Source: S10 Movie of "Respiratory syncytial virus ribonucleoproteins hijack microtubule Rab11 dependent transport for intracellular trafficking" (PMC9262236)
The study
The authors made a recombinant RSV (RSV-GFP-N) that expresses a GFP-tagged copy of the viral nucleoprotein N in addition to normal N. They film the GFP signal in living infected cells, track the spots automatically, and test the effect of drugs and of silencing a host gene, Rab11a.

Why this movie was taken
It is the control for the Rab11a silencing experiment. A549 cells (human lung epithelial line) were transfected with non-targeting siRNA for 48 h, infected with RSV-GFP-N, and imaged at 18–20 h post-infection. Single panel, single colour: green is GFP-N. In the paper GFP-N marks cytoplasmic inclusion bodies (sites of viral RNA synthesis), small cytoplasmic dots taken to be viral ribonucleoproteins (vRNPs), and viral filaments. Spinning-disk confocal at 37°C; each frame is a maximum projection of 2 planes, one every 0.15 s for about 1 min (400 frames; printed clock 0.00 to 59.85 s). Scale bar 5 µm.

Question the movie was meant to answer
How do the GFP-N-labelled structures behave over one minute in an infected cell given control siRNA?

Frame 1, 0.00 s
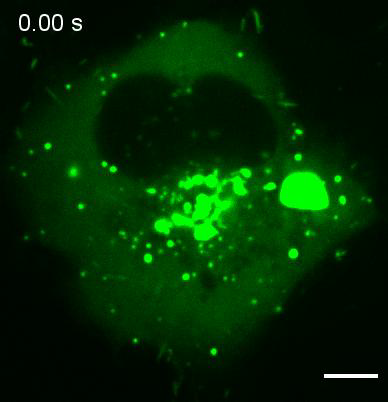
This lung epithelial cell is well into RSV infection and is both making viral RNA and, probably, exporting it. N coats the viral genome along its whole length, and with the polymerase L and its cofactor P forms the ribonucleoprotein (vRNP) that serves as template. In other work, N and P condense into liquid-like inclusion bodies where RNA is synthesised; new vRNPs must then reach the plasma membrane, where filaments assemble. Rab11a marks recycling endosomes, which motors carry along microtubules, so it is a candidate carrier. Non-targeting siRNA should leave Rab11a intact, making this cell the reference for vRNP motion.

GFP-N is already in every expected pool: one smooth inclusion body about 4.5 µm across beside the nucleus, smaller round ones, diffuse cytoplasmic N, and scattered dots that are probably vRNPs. Thin rods at the cell margin fit viral filaments. The nucleus, notched or perhaps two lying together, largely excludes N. Against it sits a cluster of irregular, partly joined bodies, unlike the rounded shape expected of free droplets; they may be crowded around the microtubule-organising centre or among membranes, though neither is labelled. Many dots surround this cluster, but a single frame cannot show whether they are travelling or whether they came from it.

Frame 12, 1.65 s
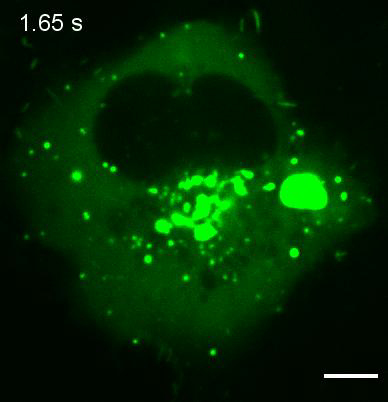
The infected cell is moving some of its N-containing dots individually through the cytoplasm while most structures barely shift. One dot beside the nucleus slides about 1.1 µm along the nuclear margin in under a second, then stops. Another, further out on the same side, starts slowly, changes direction and then speeds up, covering about 1 µm in all. Bursts near 1 µm/s with pauses and turns fit vRNPs carried by motors on microtubules, probably on Rab11a endosomes, though neither is labelled and such short paths cannot firmly exclude diffusion. Nearby dots stay almost in place, so the whole cell is not drifting. Those that appear or fade may simply be crossing the thin imaged layer.

The large inclusion body, the irregular cluster and the marginal filaments hold position. A small round inclusion moves about 0.5 µm, as does a body that comes closer to the large inclusion body without fusing. No dot is seen leaving an inclusion body.

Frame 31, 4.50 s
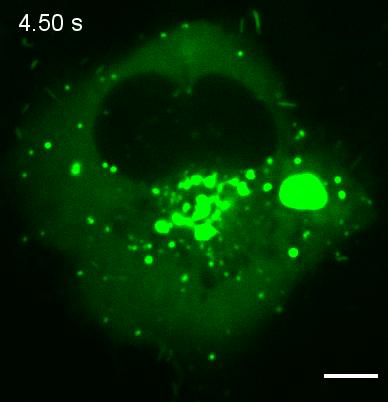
The infected cell sends one N-containing dot on a long, fast run while most other structures only jiggle or creep. Between the large inclusion and the cell edge, the dot rests for about 0.5 s, runs roughly 2.7 µm along a curved path in 1.5 s, peaking near 2 µm/s, and then rests again. A steady heading at that speed is hard to get by diffusion and fits a vRNP on a motor-driven carrier; its start beside the inclusion does not show that it came out of it. By contrast, a dot near the cell edge opposite the nuclear notch shifts inward by only 0.8 µm over nearly 3 s, slowly enough for diffusion or for brief pulls between pauses.

Two small inclusions change shape. One on the outer flank moves about 0.6 µm, mostly after 2.5 s, and lengthens along its path; this suggests a soft droplet being pulled, or two touching bodies. Another, elongated at the irregular cluster's edge, becomes rounder and more clearly separate, which fits liquid-like relaxation, though rotation could look similar. The large inclusion body and marginal filaments hold still.

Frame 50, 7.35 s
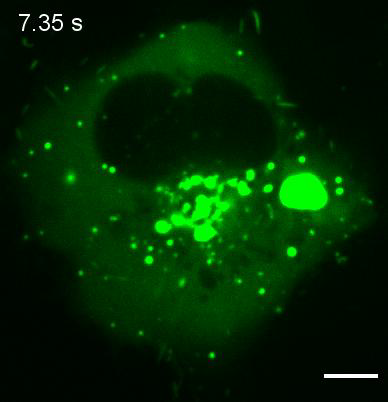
The cell's N-containing dots keep up their fast, intermittent movement, which strengthens the case for vRNP transport by motors. Between the irregular cluster and the cell edge, one dot moves about 0.7 µm nucleus-ward in under a second, pauses for about 1.5 s, then darts roughly another 0.6 µm after turning toward the cluster. It looks stretched along this last path, probably because it moves during the exposure. Its neighbour drifts about 1 µm the opposite way, more slowly, so cytoplasmic flow cannot explain both. Oppositely directed motors on microtubules could, although neither is labelled.

The small inclusion that had lengthened on the outer flank shifts nearly 1 µm further from the nucleus, mostly within 1.5 s, and looks round again. This fits a soft droplet relaxing, but it also dims, so it may be tilting or leaving the imaged layer. The large inclusion body, irregular cluster and marginal filaments stay put, and no dot visibly buds from an inclusion.

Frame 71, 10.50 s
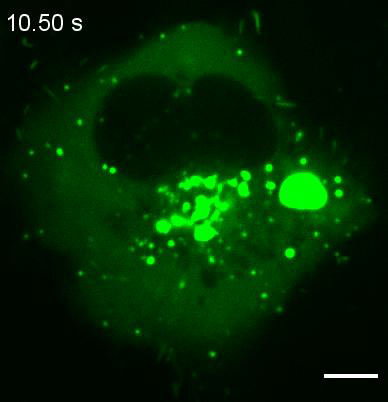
The infected cell again shows directed transport, this time inward. The small dot flanking the irregular cluster that had just turned toward it now runs about 2 µm almost straight in some 2 s, fastest at the start (over 1 µm/s), then slows and dims. A steady heading over that distance fits a vRNP on a motor-driven carrier, probably a Rab11a endosome, and its direction shows that transport is not simply export. A brighter dot near the outer flank holds still for about 1 s, then moves roughly 1.2 µm nucleus-ward, stretched along its path; a faint dot left at its start may be a fragment or a separate dot.

On the cluster's outer side, a small round inclusion grows a bump at about 10.2 s, and by 10.5 s a small dot protrudes from that edge. No dot is seen approaching beforehand, so a vRNP may be leaving the inclusion, though one rising from another depth would look alike.

A blurred small inclusion on the outer flank vanishes within about 1 s, more likely leaving the imaged layer than dissolving, so its earlier apparent rounding was weak evidence of relaxation. The large inclusion body and cluster stay put.

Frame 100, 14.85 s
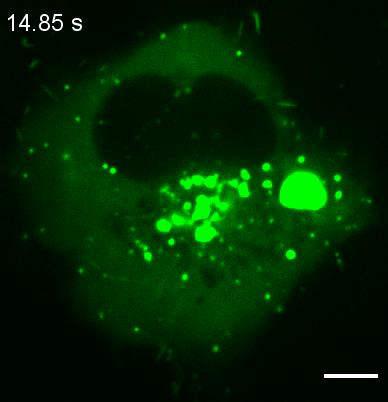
The cell moves a dot away from a small inclusion, following up the exit-like sequence. The small dot protruding from the round inclusion beside the irregular cluster is clearly separate within 0.5 s and travels about 1.8 µm in 2.5 s. It then meets another dot; the two overlap briefly and part, and one of them continues about 2 µm toward the nuclear side in 2 s. Transport away from an inclusion can thus follow at once on separation, although which dot continues is uncertain.

At the nuclear margin on the large inclusion's side, a dot shifts only slightly for about 3 s, then runs roughly 1.5 µm along the nuclear edge in about 1.5 s, stretching as it starts and dim at the end. This stop-and-go motion fits a carrier engaging a microtubule motor.

On the opposite flank, the bright dot blurs and refocuses about 0.8 µm from its earlier position, and a haze appears where the flank inclusion had vanished. Both show N bodies moving in depth, so fading need not mean disassembly.

The small inclusion beside the cluster then shifts 0.4 µm toward a row of dots and lengthens; contact or deformation is possible, but fusion is not shown. The large inclusion body and cluster hold position.

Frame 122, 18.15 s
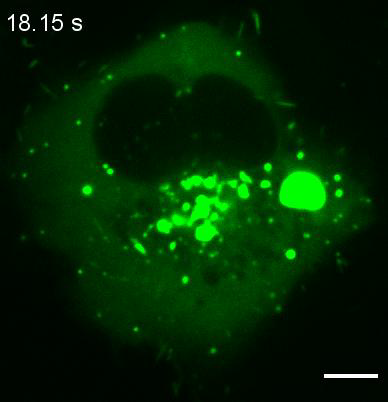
The infected cell now moves whole small inclusions as well as dots, some of them stretching as they go. Beside the irregular cluster, a small inclusion hardly moves for 1 s, then slides about 1 µm away along the row of dots and draws out into a rod roughly 1.5 µm long. Stretching along the path suggests a soft condensate under pull, probably by motors or a moving membrane, though merging with dots in the row could also lengthen it. Meanwhile a dot from that row travels about 1.4 µm the other way, toward the cluster, so local flow cannot carry both.

Beyond the large inclusion, a dot resting near the cell edge gives rise to two: a dimmer one stays, while the other leaves, turns and covers about 2.7 µm in 1.8 s, stopping against a third dot. Motors probably pulled one vRNP away from a neighbour or a larger assembly.

On the outer flank, a round inclusion sharpens from a haze that drifted in from where one had vanished, while the bright dot fades separately nearby. This is best read as the lost inclusion returning to focus, so the sharpening is not growth. The large inclusion body and the cluster's core stay put.

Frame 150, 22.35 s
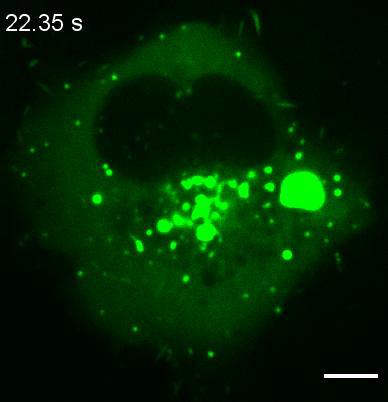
The cell remodels its small inclusions and sends at least one dot to the cell margin. In the outer cytoplasm on the side away from the nucleus, a faint dot runs about 3 µm outward in 1.5 s, near 2.5 µm/s at best, and becomes sharp as it arrives at the edge. This is outward delivery of a probable vRNP on a motor-driven carrier, although entry into a filament is not shown.

Beside the irregular cluster, the drawn-out inclusion stays rod-shaped for about 2.5 s, then gathers within roughly 1 s into a compact body that keeps a thin tail on the side away from the cluster. Pulled material flowing back while one point stays attached would fit a soft condensate tethered to a motor or membrane; tilting could also shorten it.

The nearby row of dots gives way to one round dot within about 2 s, through an elongated stage. This suggests coalescence, though dots leaving the imaged layer could look alike. Because that dot remains separate from the rod, the idea that the rod lengthened by merging with the row is weaker.

The round inclusion on the outer flank holds still for over 1 s, then travels about 1.2 µm in two steps toward the cluster. The large inclusion body and cluster core stay put.

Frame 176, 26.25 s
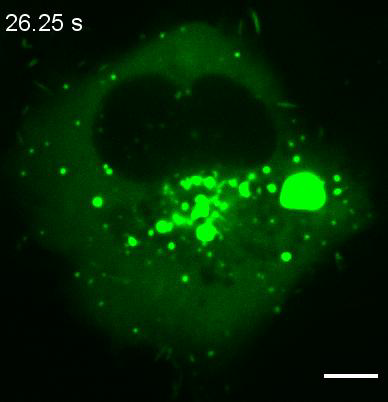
The cell probably releases N material from a small inclusion, the clearest budding-like event so far. Between the cluster and the large inclusion, a small inclusion puts out a thin extension from about 24.9 s, which lengthens to roughly 1 µm by 25.7 s, bends, detaches as a short rod and rounds up by 26.25 s into a dot about 1.1 µm away on the cluster side. Each stage is continuous and no dot approaches beforehand, which favours a vRNP or thread being pulled out over one merely passing. The inclusion does not measurably shrink, so little material left, and a dot emerging from behind it is not excluded.

Just before, a different dot moved from the large inclusion's border to the cluster's edge, over 2 µm in about 2 s, so traffic between N bodies crosses this gap.

The tailed inclusion's tail shortens into a teardrop over about 2 s; the body then shifts roughly 0.6 µm toward the former tail tip and becomes compact, which supports a soft condensate anchored there. The round dot from the former row moves up to the cluster's edge, lengthens, then returns without fusing. A dot near the nucleus travels about 1.3 µm toward the large inclusion in two steps with a 2 s pause, again intermittent transport.

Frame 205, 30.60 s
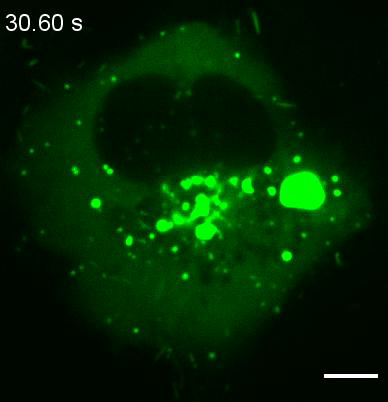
The infected cell carries one N-containing dot about 11 µm in some 3.5 s, the longest and fastest run so far. It starts near the cell tip beyond the large inclusion and follows the cell edge in an almost straight line at about 3 µm/s, passing over a resting dot without taking it along, then slows in the cytoplasm on the far side. Diffusion cannot hold a heading over that distance, and the undisturbed neighbour excludes flow, so this is very probably a vRNP carrier moved by a motor along a microtubule. It runs around the cell rather than to the nearest membrane.

On the outer flank, the bright dot stays put for about 0.7 s, fades, and by 29.1 s lies roughly 1.1 µm closer to the nucleus, where it rests and looks double. The round inclusion there, mobile earlier, now barely moves, so it too pauses.

The dot released beside the small inclusion fades within 0.75 s, so its fate is unknown. The formerly tailed inclusion lengthens again in a different direction, consistent with a soft body under shifting pull, though rotation would look similar. The large inclusion body and cluster core stay in place.

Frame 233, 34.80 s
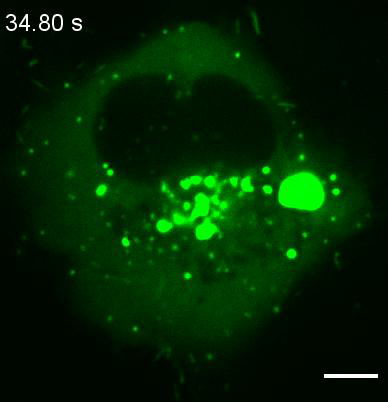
The infected cell sends a dot outward from beside the irregular cluster while its long-distance traveller pauses. The outgoing dot comes into view about 2 µm outside the cluster on the large inclusion's side and covers roughly 2.7 µm in 1 s before dimming; it fits a motor-driven vRNP carrier, though its origin in the cluster is not seen. The dot that had crossed the cell along its edge now moves only about 1.8 µm over 4 s, mostly in one short step, so even a very long run is broken by rests.

A resting inclusion also starts again. The round inclusion on the outer flank stays still for about 2 s, creeps roughly 0.4 µm, then covers nearly 1 µm toward the nucleus in the last 0.75 s, stretching along its path. This abrupt acceleration fits motors engaging a soft condensate or an attached membrane better than free diffusion.

Beside the cluster, the round dot rests for over 1 s, draws out toward the nuclear side, then breaks into faint traces and is lost. It may have been pulled apart or left the imaged layer. At the nuclear margin, two touching dots separate to about 0.7 µm, so they had been neighbours rather than a merged droplet. The large inclusion body and cluster core remain nearly stationary.

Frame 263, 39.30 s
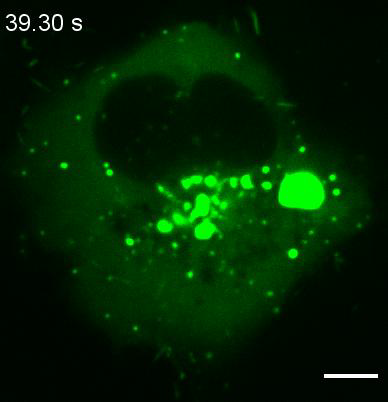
The infected cell restarts its long-distance dot, which covers a further 9 µm or so in about 3.3 s. After its pause near the cell edge it turns inward, then bends to run across the cytoplasm outside the irregular cluster at 2–3 µm/s, until it dims. Two runs of about 10 µm joined by a slow phase fit one vRNP carrier detaching from a microtubule motor and engaging another track, although its faintness makes the last stretch less certain.

Another dot moves outward. Starting on the cluster's outer flank, it creeps at first, then moves over 2 µm away in about 3 s, at best near 1.2 µm/s, before dimming. Traffic thus goes several ways, as expected if motors of opposite polarity operate; budding of this dot from the cluster is not shown.

The round inclusion that had just accelerated disappears within 0.75 s, probably leaving the imaged layer. A compact body sharpens about 4 µm further out by 37.8 s, then moves 0.9 µm toward the cell edge; a haze already lay there, so it is more likely the faded double-looking dot returning.

On the cluster's nuclear side, a beaded row of N material straightens into a thin strand, perhaps along a track or membrane tubule. The large inclusion body and cluster core stay put.

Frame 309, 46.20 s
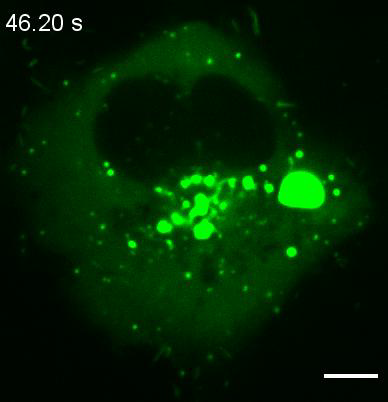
The infected cell delivers one N-containing dot to its margin in the clearest outward run so far. The dot creeps at first, then travels about 4 µm in 1.7 s (roughly 2.4 µm/s) and reaches the edge after about 7 µm in all. There it stretches along its path into a thin rod about 1.4 µm long between 44.7 and 46 s, dimming as it does. It is then too slow for motion blur, so a vRNP may be unfolding or aligning beside the marginal filaments; tilting or defocus could also dim it, and lasting incorporation is not seen. A nearby filament shifts outward by over 1 µm, so not every marginal structure is still.

On the outer flank, a dot runs about 2.8 µm inward in 1.2 s, so delivery and return occur together. The compact body there blurs, moves slightly nucleus-ward and fades over about 1.5 s.

Within the irregular cluster, a curved strand of N material some 2 µm long still joins the core to a small inclusion on its nuclear side, as it has from the start. A lone liquid thread should round up or break, so a membrane tubule or microtubule probably holds it. The straight strand beside it pivots slightly, its outer end now bead-like. The large inclusion body stays put.

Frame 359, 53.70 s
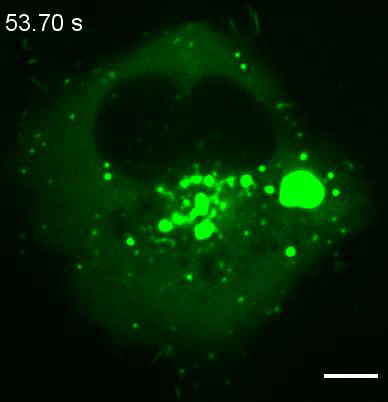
The infected cell now has several N-containing dots running at once, especially around and beyond the nucleus. Beyond the nuclear notch, one dot covers over 3 µm in a series of steps, first at nearly 2 µm/s, and comes to rest about 1.3 µm from a nearly immobile dot it has passed without merging. A second in the same region moves about 3.2 µm in 1.5 s. On the outer flank, one leaves the nuclear side and covers 2.6 µm in 1.5 s, turns sharply and creeps another 2.6 µm in the next 3.5 s, while another moves about 2.8 µm toward the cell edge in 2.5 s. Neighbouring dots stay still, so these are separate carriers; steady headings and sharp turns fit vRNPs moved by motors on crossing microtubules.

On the irregular cluster's outer side, a compact N body draws out into a thin, curved strand nearly 2 µm long and stays extended for seconds. A free droplet should round up, so a membrane tubule or microtubule probably holds it. The strand joining the core to the nuclear-side inclusion persists with no clear loss of signal. The large inclusion body stays put, its outline shifting slightly, and no dot visibly leaves it.

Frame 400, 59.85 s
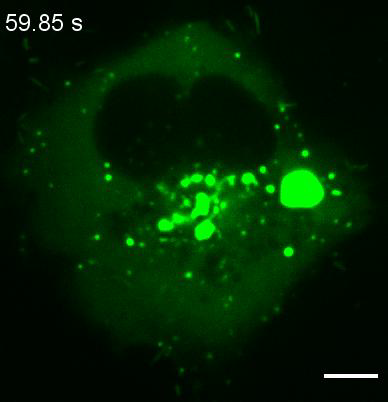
The infected cell ends the minute still driving dots in fast bursts. One of two neighbouring dots beyond the nucleus drifts slightly for 3 s, then moves about 2 µm along the nuclear margin in under 1 s, at roughly 2.6 µm/s, while its partner stays put. It looks double as it goes, fades, and heads toward a filament whose base looks rounder and brighter; delivery there is not shown. A second dot runs about 3 µm along the far cell edge, mostly within 2 s, and ends beside marginal filaments, again without visible incorporation. A third follows the nuclear margin near the large inclusion for about 2 µm, rests for seconds, then moves about 1 µm more, a clear run-pause-run.

The curved strand outside the irregular cluster shortens into faint fragments, so its tether was temporary or it tilted out of the layer. The large inclusion and cluster core stay put. Over the minute, this control cell thus combines nearly stationary large N bodies with intermittent vRNP traffic in several directions, including runs of up to about 11 µm that only motors readily explain; this movie alone cannot test whether Rab11a is required.

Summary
RSV builds its RNA in N-rich inclusion bodies, and the resulting vRNPs must reach the plasma membrane, where filaments assemble. In other work, vRNPs travel along microtubules with Rab11a, and lowering Rab11a abolishes their directed movement [PMC13456277]. In this cell, one large inclusion about 4.5 µm across and the core of an irregular juxtanuclear cluster stay nearly in place for the whole minute. Most N-containing dots, probably vRNPs, jiggle or rest at any moment, but some burst into runs at 1–3 µm/s. One runs about 11 µm along the cell edge (26.6–30 s), slows for several seconds, then covers a further 9 µm (35–38 s). Another travels about 7 µm to the cell margin and stretches into a thin rod there (41–46 s). Others move inward, around the nucleus or toward the cluster. Small inclusions also move, and some stretch and then compact (15–26 s). One small inclusion puts out a thread that detaches as a dot (25–26 s). Many dots appear or vanish abruptly, probably by crossing the thin imaged layer.

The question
Largely answered for one cell. Large inclusions and most marginal filaments hold position, while small dots and some small inclusions move intermittently in several directions. The clearest evidence is in the frames leading to 4.50, 30.60, 39.30, 46.20 and 53.70 s for dots, and to 18.15, 22.35 and 34.80 s for small inclusions. Motors, microtubules and Rab11a are unlabelled here. With one automatic measure (net movement of at least 1.5 µm within 1.5 s, fairly straight), this cell gives 20 runs in 589 tracks, the paper's Rab11a-silenced cell 7 in 829 and its nocodazole-treated cell 1 in 730. That direction fits microtubule and Rab11a dependence, but it is one cell each, a few links may be false, and cells differ in dot number. Exit from small inclusions is suggested twice; incorporation into filaments is not shown.

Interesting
1. A small inclusion extends a thread about 1 µm long that bends, detaches and rounds into a dot within about 1.3 s (24.9–26.25 s); another releases a dot at about 10.2–10.6 s. These look like vRNPs leaving small inclusions, perhaps pulled by carriers. Confidence is moderate, because a dot rising from behind could mimic it and the first inclusion does not measurably shrink. Test: fast 3D imaging with labelled Rab11a and genomic RNA.

2. A dot reaching the cell margin stretches into a rod about 1.4 µm long and dims (44.7–46 s). It may be aligning with the membrane or entering a filament. Confidence is good for the change of shape, low for its meaning. Test: label the viral surface protein G and the plasma membrane.

3. Thin N strands persist in the cluster: one joins core and neighbouring inclusion for the whole minute, and others last for seconds (39–54 s). Free liquid threads should round up, so membrane tubules or microtubules may hold them. The cluster also becomes slightly less connected late on, though bleaching or focus drift could contribute. Test: label ER, Rab11a and tubulin, and add nocodazole.

4. The large inclusion keeps a flattened side, although a free droplet should be round. It may press on membrane, cytoskeleton or cortex, or have a stiffer surface. The shape is clear, its cause a guess. Test: 3D imaging with membrane and actin labels, then depolymerise the cytoskeleton.

